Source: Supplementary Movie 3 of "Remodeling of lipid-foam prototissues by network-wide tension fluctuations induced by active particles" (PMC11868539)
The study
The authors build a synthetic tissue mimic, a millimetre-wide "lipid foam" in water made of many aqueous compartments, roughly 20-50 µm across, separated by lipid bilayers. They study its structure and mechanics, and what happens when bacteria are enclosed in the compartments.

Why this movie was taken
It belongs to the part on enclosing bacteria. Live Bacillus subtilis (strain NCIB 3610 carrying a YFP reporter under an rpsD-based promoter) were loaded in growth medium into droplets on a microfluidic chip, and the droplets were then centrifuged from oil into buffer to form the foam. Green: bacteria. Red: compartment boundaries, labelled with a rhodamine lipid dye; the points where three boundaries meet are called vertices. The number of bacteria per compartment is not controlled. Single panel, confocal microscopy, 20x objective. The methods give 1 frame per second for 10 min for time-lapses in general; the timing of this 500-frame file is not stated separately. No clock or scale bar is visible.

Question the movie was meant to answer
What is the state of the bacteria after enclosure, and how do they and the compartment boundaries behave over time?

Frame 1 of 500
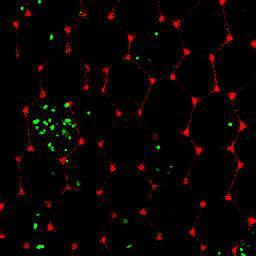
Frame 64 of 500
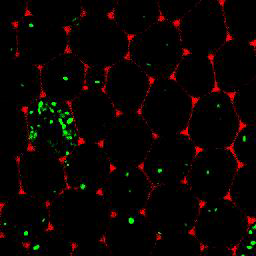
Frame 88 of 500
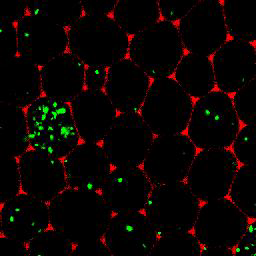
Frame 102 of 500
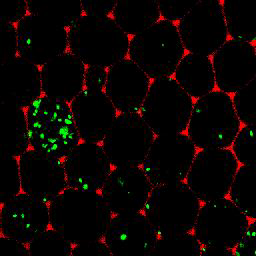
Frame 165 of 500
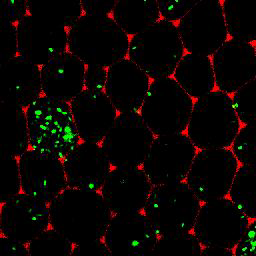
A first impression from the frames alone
Some compartments stay free of interior cells throughout while their neighbours gain them, a built-in leak control. In the sampled frames the interiors of these two compartments show no clear bacterium from start to end, although cells appear in surrounding compartments and visible numbers in the field roughly double. A leaky foam, or one that let cells cross bilayers freely, should begin to fill them. This supports the boundaries being bacteria-tight more directly than failing to trace a crossing. It also means the overall rise is limited to compartments that already held cells out of plane. Cells overlapping their edges are not counted.

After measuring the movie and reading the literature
Chambers that look empty may not be
Three of 21 outlined chambers of this artificial tissue show no bacterium in their interior in any of 500 frames, but another looked just as empty until frame 375 and then held one, so emptiness in a single optical slice does not show that the walls are bacteria-tight.

What could not be tested comes first. Calling a chamber a leak control needs proof that it is empty at every depth and that cells cannot change chamber. The film has one optical slice and one colour, and the other two movies have no bacterial channel.

The observation holds. Three of 21 outlined chambers, A (upper), B (lower left) and C (upper right), have no core detection in any of 500 frames; the same detector finds cells in 18 of 18 others. In equal discs their green never exceeds 32, 12 and 26, against at least 235 in five comparison chambers. Meanwhile in-plane cells outside the crowds rise from about 21 to 38 per frame at steady brightness, with 16 of 18 occupied chambers gaining and two losing.

The interpretation is only partly supported. Chamber 24 was dark inside for 374 frames and then held a cell; chamber 13 was dark until about frame 208. At frame 200 a list of dark chambers would have had five members, two of them later occupied; at frame 350, four and one. Darkness in one slice therefore does not certify emptiness, and the claim that all gains occur in chambers already holding cells is untested.

The late cells first appear near walls. In 24, a body rests on or inside the wall near a vertex and leaves at frames 373-375, with the neighbour's side nearly dark in the preceding period. In 13, a neighbour's cell touches the shared wall at frame 202 and fades at 206-207, and a cell is inside 13 at 208; but a cell is also still on the neighbour's side at 208. I infer wall-hugging cells already present and out of focus, as reported for E. coli in vesicles. Crossing is not seen, but without a verified crossing to test the method it is not excluded.

Chamber A has a faint doublet on both sides of one wall, closer together than chance, so its edge is not certainly clear.

What remains is ordinary. No gross leak filled these three chambers in this slice. The paper reports 0 to 40 bacteria per compartment, a histogram reaching about zero and dye-tight bilayers, and its stills show chambers without visible cells. Whether three empties fit random loading depends on an unknown mean: P=0.55 at 2, 0.006 at 4. The useful point is a caution: emptiness in one slice is provisional.

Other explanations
1. At least one of A, B and C hides an off-plane wall-hugging, sessile or dim cell. For: the late cases 24 and 13; A's edge doublet. Against: dark in all 500 frames, whereas in the traced compartments with a recorded interior cell the longest later gap was 71 frames, apart from A's edge signal. About 30%.
2. Cells crossed into 24 or 13. For: late onset, occupied neighbours, and in 13 a suggestive sequence: a cell in neighbour 12 reaches the shared wall at frame 202, is dim or lost at 206-207, then a cell is seen 4.5 px inside 13 at 208 and 8.5 px inside at 209, after which 12's side near the wall is dark to 216. Against: at 208 both are present at once, 136 on 12's side and 85 on 13's; no continuous track through the wall. With one frame between positions this is not excluded. About 7%.
3. Compression or display artefact. Bright cells are retained in 18 of 18 others; very dim cells might not be. About 3%.
4. Poisson loading alone: P(at least 3 empty of 21) is 0.55 at mean 2, 0.08 at 3, 0.006 at 4, 2e-5 at 6. The mean is unknown, so undecided; the two crowds suggest over-dispersion.
5. Larger compartments stay empty: 2562, 2791, 2219 px against 1409-2432, p=0.023. Three cases, post hoc, section height unknown; not relied on.

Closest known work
Nearest, opened: PMC11868539, the source. Same: compartments with about 0 bacteria, dye-tight walls. Left as new: only the frame-by-frame record for this film (3 of 21 dark throughout, 2 of 18 late by more than 200 frames).
PMC9407364, opened in passages: motile E. coli in lipid vesicles, typically just below the inner surface; supports wall-hugging; single vesicles, no neighbours.
PMC8695039, opened in passages: E. coli in W/O/W droplets released by droplet bursting; same containment question, no bilayer network.
PMC13038637 and PMC9999206, abstracts only: Poisson loading assumed; random encapsulation leaves many empty droplets.

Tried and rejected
- Watershed masks merged a neighbour into A and split the crowd, giving false occupancy (8% of frames) for A; replaced by traced outlines and core discs.
- A's edge doublet as an interior cell: both sides lie closer along the wall than chance (1.5 against 5.0 px; 0 of 240 circular shifts as close) and co-occur somewhat above chance (46 against 37 frames, p=0.03). It may be one object imaged twice or two cells; unresolved, so A is empty in its core, not certainly at its edge.
- Crossing from 26 to 24: no transit seen in the slice. At 72-79 the signal sits on the wall itself, so its side is uncertain.
- Crossing from 12 to 13: suggestive order, but both cells at once at 208; a dim near-wall reading of 70 on 13's side at frame 194 precedes it.
- Brightening as the cause of the rise: peak steady. Focus change not excluded: the 24/26 wall shifts 2 px and bright red area varies, 1694 to 2167 px.
- Size effect: three cases, post hoc.

